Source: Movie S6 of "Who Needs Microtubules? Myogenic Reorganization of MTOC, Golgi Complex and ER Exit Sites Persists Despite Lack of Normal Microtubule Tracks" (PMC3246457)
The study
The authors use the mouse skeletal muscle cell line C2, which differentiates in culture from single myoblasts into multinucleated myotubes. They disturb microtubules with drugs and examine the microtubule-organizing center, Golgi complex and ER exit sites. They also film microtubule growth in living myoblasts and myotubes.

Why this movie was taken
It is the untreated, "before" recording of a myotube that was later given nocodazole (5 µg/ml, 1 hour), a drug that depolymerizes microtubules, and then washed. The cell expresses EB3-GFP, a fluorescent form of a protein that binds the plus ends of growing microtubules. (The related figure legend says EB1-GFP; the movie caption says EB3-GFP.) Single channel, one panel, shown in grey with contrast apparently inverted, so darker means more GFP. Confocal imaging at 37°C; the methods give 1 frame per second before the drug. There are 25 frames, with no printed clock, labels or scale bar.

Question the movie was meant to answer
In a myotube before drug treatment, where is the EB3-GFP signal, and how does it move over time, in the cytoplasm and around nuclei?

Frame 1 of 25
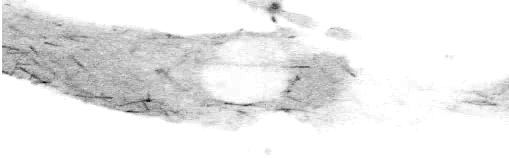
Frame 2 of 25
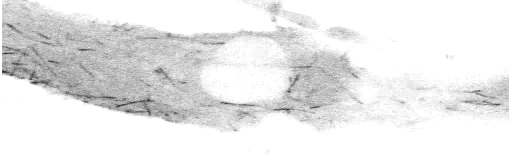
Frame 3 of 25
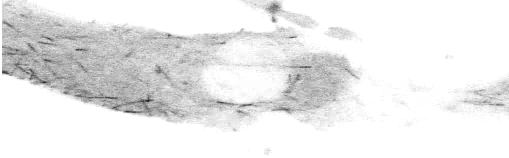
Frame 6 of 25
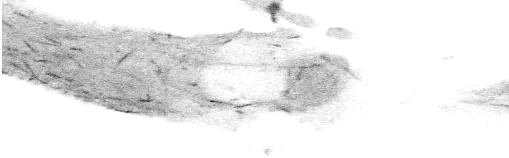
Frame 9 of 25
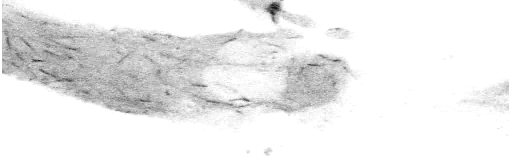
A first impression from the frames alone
Fixed compact EB3 spot with streaks aligned to it at several optical levels. Seen: a compact spot stays in nearly the same place through the movie, weaker around frames 8-12. Oblique streaks lie against it in frames 1-3, and in frames 14-15 a longer oblique streak points straight at it. A growing plus end in this plane would have moved away. Known: EB proteins can be found at centrosomes, and regrowth from pericentrin-positive cytoplasmic seeds is described in muscle cells. Inference: a residual centrosome or cytoplasmic organizing site, or a crossing point or aggregate. The aligned streaks raise the interest, but their direction relative to the spot is not resolved.

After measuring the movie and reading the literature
A still EB dot, silent after drug washout
In the one myotube filmed (1 of 1), a small still dot of a microtubule-end protein is seen before a microtubule-dissolving drug, a probably identical dot is seen after it, and no burst of growth was seen from that dot during washout; what the dot is was not tested.

What the claim lacks comes first. There is one myotube, no centrosome marker and no z-stack, and even the protein is uncertain: the caption says EB3-GFP, the legend EB1-GFP. Identity and mechanism are therefore untested.

The first reader saw a compact spot that stays put while growing microtubule ends come and go. That is right. In Movie S6 it lies at one position in 23 of 25 frames and exceeds 5 noise units in 19, being weakest in frames 7-12. Over the full recording it is the stronger of two persistent interior points; within shorter stretches other points persist too. Focal jumps mean that streaks in different frames do not share a plane.

The streaks are weaker evidence. One moves out, one moves in, and others pass by. Radial alignment is at the 80th percentile of 408 control points overall and the 95th in the second half only, amid little streak signal. The score finds a myoblast centrosome at the 99th. Nucleation at the spot is not shown.

The telling test is Movie S7, the same cell after an hour in nocodazole. Comets are almost gone, yet a compact spot is the strongest interior point and is found in 101 of 139 frames. If it is the same spot, a crossing of dynamic microtubules is ruled out. Its distance from the nucleus has grown and it is round rather than oblong, so sameness is likely, not proven. A residual centrosome is my best guess; a clump of overexpressed EB protein is not excluded.

During washout the myoblast centrosome in Movie S5 (1 of 1) brightens more than fourfold, while the myotube spot (1 of 1) shows no sustained rise and no halo, then fades. The apertures and zooms differ, the clocks are missing, and focus drift or bleaching may contribute to the fade. A clump would also stay silent.

The source paper already proposes that cytosolic spots in myotubes are centrosomal remnants that produce EB3 puncta, and its Figure 11B prints this dot, unmarked, before and after washout while measuring only the nuclear rim. Elsewhere, pericentrin-positive cytoplasmic seeds in differentiated muscle cells do regrow microtubules, which argues against silence as a rule, although centrosome attenuation in muscle is well known. What is left as new is narrow: in one cell, an EB-positive dot of a known kind is present after nocodazole and is not seen to flare. Centrin staining of several such cells would decide what it means.

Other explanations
(a) Aggregate or condensate of the expressed GFP fusion, about 28%. For: overexpression; EB3 is prone to form poorly dynamic droplets (PMC12661437); predicts drug resistance and no flare. Against: one spot rather than a range of sizes. Not excluded.
(b) Drug-resistant microtubule stub, satellite or Golgi-attached cluster, about 10%. For: residual microtubules on pericentrin dots after chronic nocodazole in myoblasts; EB3 reported at satellites; the oblong S6 shape. Against: single and fixed.
(c) Crossing point of dynamic microtubules or end-on plus end, about 2%. Against: a spot is present with comets gone.
(d) Pixel or codec artefact, under 1%. It changes with focus and is not at the same pixel in S7.

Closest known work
Nearest: PMC3246457 (source, opened by keyword plus Figs 9 and 11): same cell and same proposed class of structure; the dot is pictured but not remarked on in passages read. New is only the measurement that a dot persists after drug and does not flare, in 1 cell.
PMC5640514 (opened by keyword): microtubules regrow from pericentrin-positive cytoplasmic seeds in differentiated C2C12 after nocodazole; fixed cells. Its seeds do regrow, which counts against a general silence.
PMC7349303 (opened by keyword): review, centrosome attenuation in striated muscle; a silent remnant would fit.
PMC12863296 (opened by keyword): osteoclasts, EB1 asters at centrioles and nuclear envelope on washout; opposite outcome.
PMC4518901 (opened, abstract): EB3 at centriolar satellites.
PMC12661437 (opened by keyword): EB3 condensates, main rival.
PMC1971230 (opened by keyword): EB3 in myogenesis, plus ends; no such dot in passages read.
PMC1090566 (search abstract only): aggregates of an EB1 mutant.

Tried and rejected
Radial streak alignment as proof of nucleation: not significant overall, although the score recovers myoblast centrosomes. Comet direction: 1 out, 1 in, broken by focus jumps. Small-aperture ratio in S5: jumped between dark points and was affected by display saturation; replaced by a wide aperture, a lower bound. Persistent-spot search in S2/S3: crowded by overlapping tracks and its list truncated, not used. S7/S5 timing: no clock; frame spacing cannot be fixed. Matched-aperture S5/S7 comparison and landmark registration of S6 to S7: not run. Oblong shape as a centriole pair: dropped, the S7 spot is round.

